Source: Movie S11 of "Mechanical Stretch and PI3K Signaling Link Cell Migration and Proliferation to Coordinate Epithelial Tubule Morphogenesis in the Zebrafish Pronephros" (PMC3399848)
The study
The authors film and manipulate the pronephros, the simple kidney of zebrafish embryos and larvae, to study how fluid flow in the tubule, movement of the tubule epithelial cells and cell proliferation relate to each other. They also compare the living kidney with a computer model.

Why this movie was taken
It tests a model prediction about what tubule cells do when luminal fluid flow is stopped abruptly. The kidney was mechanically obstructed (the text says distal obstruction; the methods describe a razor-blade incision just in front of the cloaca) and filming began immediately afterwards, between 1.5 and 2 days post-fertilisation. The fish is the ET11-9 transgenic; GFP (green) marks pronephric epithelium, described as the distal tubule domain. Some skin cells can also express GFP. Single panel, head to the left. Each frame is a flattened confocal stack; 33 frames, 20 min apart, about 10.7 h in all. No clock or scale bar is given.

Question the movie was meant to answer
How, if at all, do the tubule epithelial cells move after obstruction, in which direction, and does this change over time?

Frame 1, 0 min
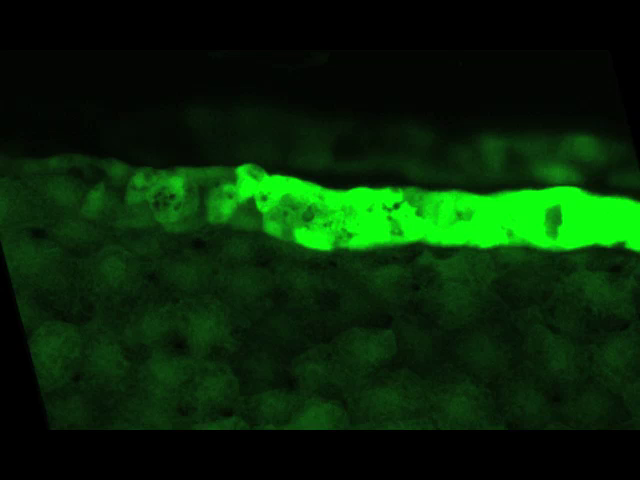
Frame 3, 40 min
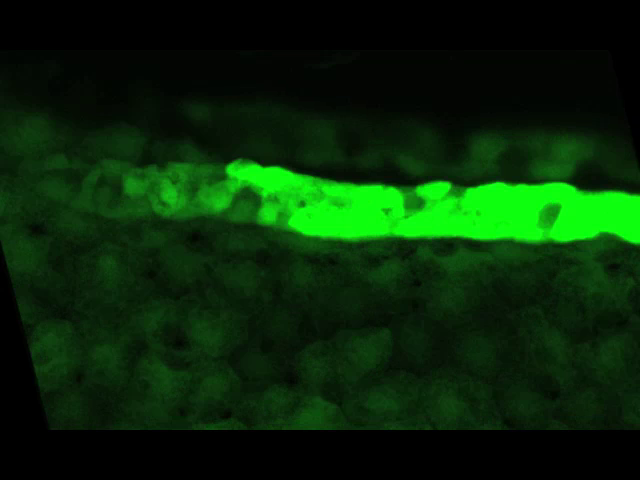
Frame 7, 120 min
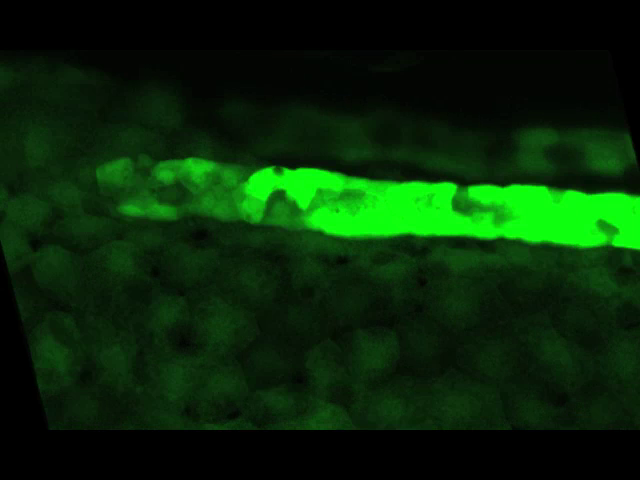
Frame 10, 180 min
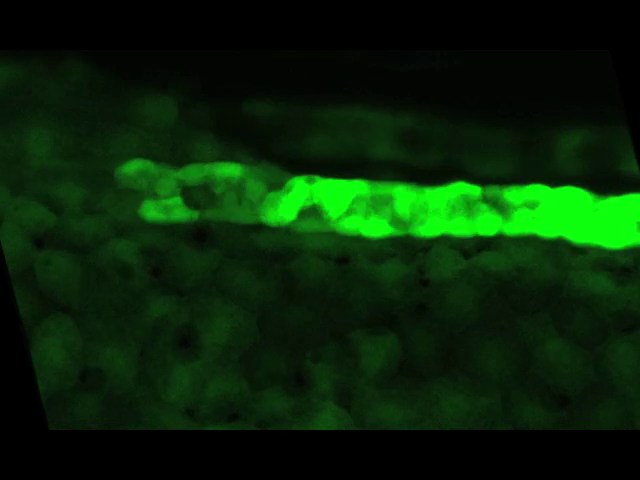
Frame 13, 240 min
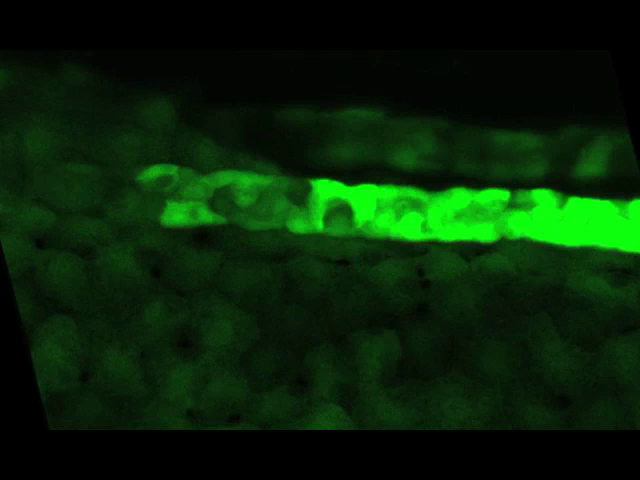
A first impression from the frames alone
Tailward motion starts after a lag, then abruptly and together in both tubules. Frames: for about 40 min the dim cell and the brightest blob in the opposite band hold position or slip slightly headward. Between 40 and 80 min both begin moving tailward, and they then keep similar, fairly steady speeds for hours. Known: recoil of a cut elastic tissue is normally fastest in the first seconds to minutes. Inference: a lag followed by steady motion argues against simple elastic recoil as the main driver. It fits a triggered response better, such as sensing lost flow, repolarising the crawling machinery, wound signalling, or a seal forming so that pressure builds. The synchrony suggests a shared trigger or shared deep-tissue movement rather than independent decisions by single cells.

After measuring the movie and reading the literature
Cut kidney tubules reverse after a short delay
In one zebrafish embryo filmed after its kidney was cut near the tail, the cells of both tubules first slipped slightly headward, then within about 20 to 60 minutes of filming switched to a tailward slide lasting about 3.5 hours that slowed in both at the same frame; what drives this was not tested.

Kidney tubules of this age normally creep headward. Here the tail end was cut and filming began soon after. The first reader saw a pause, then a sudden tailward start in both tubules, and argued against elastic recoil. This is one fish with two tubules; no other opened movie (0 of 5) shows a cut, and the cause cannot be tested here.

The observation holds, with corrections. In the first 20 min, 7 of 7 landmarks slip headward. Opposite-tubule landmarks (3 of 3) turn at the next step and focused-tubule landmarks (4 of 4) one step later. Both then move at about 7-13 px per 20 min, sagging slightly, until about 260 min, when both slow at the same step. A start/stop shape is best for the focused tubule; for the opposite tubule a smooth hump fits about equally well, so a sharp stop is not established there.

It is not drift: skin moved about 8 px against about 100. But skin turns tailward at the same step and moves until about 120 min. This partly meets the reader's own refutation test, in timing though not amount. Some early pull from the wounded tail is likely. During the run itself, step-to-step fluctuations of the tubules and skin are not positively shared (tubule-tubule r -0.35), so apparent coupling comes mainly from common start and stop.

On mechanism, simple recoil is a poor account of the filmed motion, but recoil before frame 1 could have been missed. The lag may be residual headward migration, similar in sign and size to uncut S4, or partly settling. Synchrony is weak evidence, because one cut severs both tubules. The authors' model, rerun, reverses at once, though central cells do hold a plateau; a late stop of flow would reconcile it.

Hours-long reversal also occurs uncut in 2 of 5 movies: one-sided in S10, and in S12, where the authors plot it after drug washout and cannot explain it. S1, S3 and S4 show none at start-up.

The paper reports transient backward migration in S11; no time course appears in the passages and figures checked. Injury is known to override headward migration transiently, even without flow, while one study reports no delay after cell death. A delayed, active, time-limited response is my leading guess (about 45%), shared tissue pull next (30%). What remains new is timing, from one fish.

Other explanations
1. Shared deep-tissue or wound-contraction pull, partly passive: about 30%. For: skin onset at the same step; raw tubule-tubule correlation 0.92; residuals 0.67 between tubules and 0.71 with skin over steps 3-19; 0.92 between tubules over steps 14-20. Against: inside the run (steps 4-13) the correlations vanish (tubule-tubule -0.35, tubule-skin 0.31 and -0.54), so the longer-window values mostly reflect shared start and stop; skin stops by about step 7; the tubules diverge late (steps 24-32).
2. The authors' model, passive re-spacing once flow bias ends: about 12%. In my rerun (20 cells, their parameters) cells reverse at once; 2 of 3 sampled cells hold a plateau then relax gradually, the third decays at once. The plateau fits this movie, the missing lag and, in the focused tubule, the sharp stop do not. A late stop of flow (wound sealing) would rescue it; untestable.
3. Elastic recoil: about 3% for the filmed motion; recoil before frame 1 cannot be excluded.
4. Handling, anaesthesia or settling: about 10%. 3 of 5 other movies show no start-up reversal, but uncut S12 does. Settling could explain the step-1 slip and so part of the apparent lag.

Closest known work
Nearest: PMC3399848 (source, opened), same movie and reversal, called transient; left as new are only the onset, duration and two-tubule timing. PMC6131511 (opened): injury after about 36 hpf transiently overrides headward migration, also without flow; laser injury to part of one duct rather than a whole-body cut. PMC4092191 (opened): migration into a laser gap, no delay after cell death, fastest first, slowing over hours; here a delay and a sustained run. PMC5069491 (opened): tailward tubule movement before 24 hpf, linked to pull from the distal segment; no acute cut at this age. PMC9322613 (opened): nucleotide signals in tubule repair; no onset timing in the passages read. PMC2613420 was tried from memory and is not available.

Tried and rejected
Whole-window phase correlation locked to static background and under-read the tubule; replaced by local matching. Plain exponential decay degenerated to a line; lagged exponential, ramp-down and smooth hump were then tested: worse than boxcar for the focused tubule, hump about equal for the opposite one. Shared-driver correlation did not hold within the run. Tail-first wave and stretch gradient: inconsistent across windows. Rigid drift: skin 8 px vs about 100. Micrometres: no scale. S3's fast early headward motion has no skin reference.

